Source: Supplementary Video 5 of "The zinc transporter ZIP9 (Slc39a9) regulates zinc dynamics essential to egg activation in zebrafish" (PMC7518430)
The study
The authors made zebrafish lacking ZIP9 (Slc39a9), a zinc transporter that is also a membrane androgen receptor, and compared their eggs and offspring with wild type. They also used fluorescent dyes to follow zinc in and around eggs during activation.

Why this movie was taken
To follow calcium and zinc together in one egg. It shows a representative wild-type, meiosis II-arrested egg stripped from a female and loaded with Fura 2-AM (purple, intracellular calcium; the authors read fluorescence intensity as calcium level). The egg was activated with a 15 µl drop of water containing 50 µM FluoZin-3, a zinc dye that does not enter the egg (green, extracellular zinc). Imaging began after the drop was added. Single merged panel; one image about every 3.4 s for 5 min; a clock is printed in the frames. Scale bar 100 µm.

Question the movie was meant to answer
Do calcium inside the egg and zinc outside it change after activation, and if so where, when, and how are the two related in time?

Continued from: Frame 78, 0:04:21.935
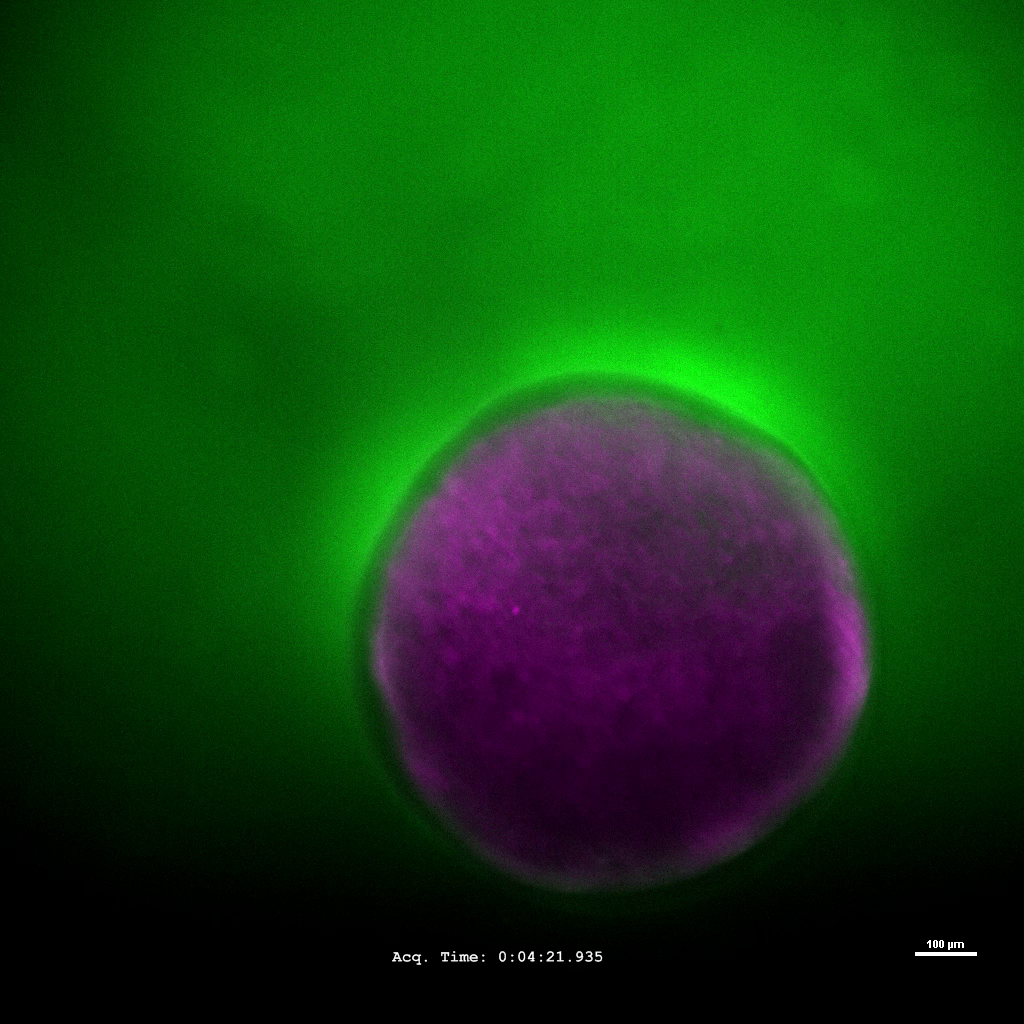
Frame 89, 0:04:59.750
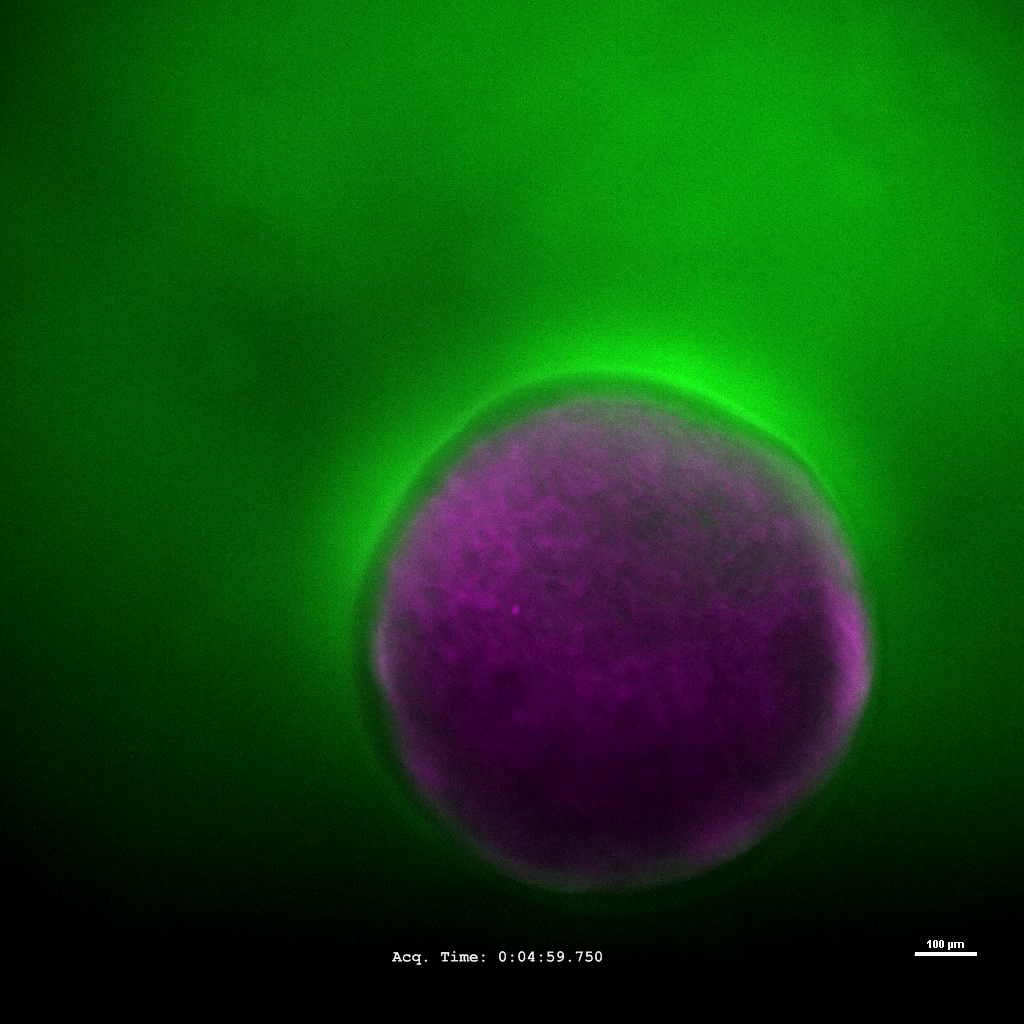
The egg has reached a quiet late phase, with little sign of new activity, although its zinc signal is not fully steady. The FluoZin-3 band is now brightest on the shoulder beyond the original site, and both change only by a few percent, while the second flank's band loses about another 8%, so its decline continues at much the same pace. A band that steep would normally blur by diffusion over minutes, so residual release, or zinc held at the chorion, probably sustains it. Dimmer patches in the water near the declining flank shift and deepen slightly, suggesting slow flow or uneven dye that also shapes the zinc signal. The haze has crept down both sides, but the far pole is still much dimmer than the band, leaving release there untested if little dye reached it.

Fura 2 shows no second wave, and the remaining bright cortical spot persists. The gap beneath the chorion barely changes, so separation has slowed and full chorion lifting is not seen by 5 min. Overall, a brief calcium rise precedes prolonged extracellular zinc accumulation, consistent with calcium-triggered exocytosis but not proof of it.

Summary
A zebrafish egg keeps cortical granules docked beneath its membrane; from other work, water contact triggers a calcium wave (PMC12173237) that drives their exocytosis and lifts the chorion. Here, Fura 2 rises across most of the egg within about 14 s: slightly in the flank that is already bright, nearly twofold in the adjoining cortex, and last, near 21 s, in the opposite flank. It then decays, partly or fully. The order of the peaks suits a calcium wave, but no moving front is resolved. FluoZin-3 glows faintly over the cortex by 35–38 s and is clear in the water by 45 s. The plume edge advances at about 10 µm/s, to 400 µm at 76 s and past 600 µm, out of the field, by about 103 s, while the near-egg band extends around both shoulders. Zinc beside the original site nears a plateau by 187 s; the second flank's band dims steadily from about 200 s, and the bath keeps brightening ever more slowly. Meanwhile the egg shrinks, mostly while calcium is high, and later shifts inside a stationary chorion contour, so a one-sided gap opens without the chorion itself rising. No second calcium wave appears by 300 s. Calcium-triggered exocytosis fits this order, but no vesicle fusion is resolved.

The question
The movie answers this partly. Extracellular zinc clearly rises: it is undetectable at 0.7 s, faint at 35–38 s, clear by 45 s, strong at 76 s and widespread at 150–300 s. Intracellular calcium probably rises first, peaking at about 11–21 s depending on region, so zinc becomes visible some 25 s after the main calcium peak and far outlasts it. In space the match is loose: zinc appears first beside the cortex where Fura 2 nearly doubled, then from about 60 s along the flank where Fura 2 was brightest, but hardly at the opposite flank, where Fura 2 rose by almost half. The true lag is uncertain because imaging began after the drop and dye had to reach the egg. Fura 2 intensity without a ratio is also sensitive to focus, loading and the egg's shrinkage. One egg without a calcium block cannot show causation, and the dark far side cannot be called non-releasing.

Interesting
First, zinc stays one-sided for 5 min. Release sites may be polarised, or dye may reach only one side. In the paper's other wild-type zinc movie a dim dye signal surrounds the whole egg and is strongest opposite the burst, yet bright zinc still builds on one side. I therefore lean, moderately, toward polarised release, with dye access still unsettled in this egg. Immersing eggs uniformly in FluoZin-3, marking the micropyle and adding saturating zinc afterward would distinguish these.

Second, the egg's visible diameter falls by roughly 3% within 17 s, 6% by 76 s and 8% by 300 s, much of it before strong zinc signal. Cortical contraction, granule discharge or a focus shift could contribute; I am moderately sure of the shrinkage, not its cause. Volume imaging with membrane and chorion labels, with and without actomyosin inhibitors, would test this.

Third, the gap beside the egg stays dimmer than the band although released zinc must cross it: beside the original site it is about a third as bright as the band at 76 s and about 60% at 300 s. The chorion or perivitelline contents may hinder dye, or bind zinc more tightly than dye does, and scattered light may account for part of the later filling. I am confident of the contrast, unsure why. An inert dye of similar size, dechorionated eggs and added zinc would separate these explanations.

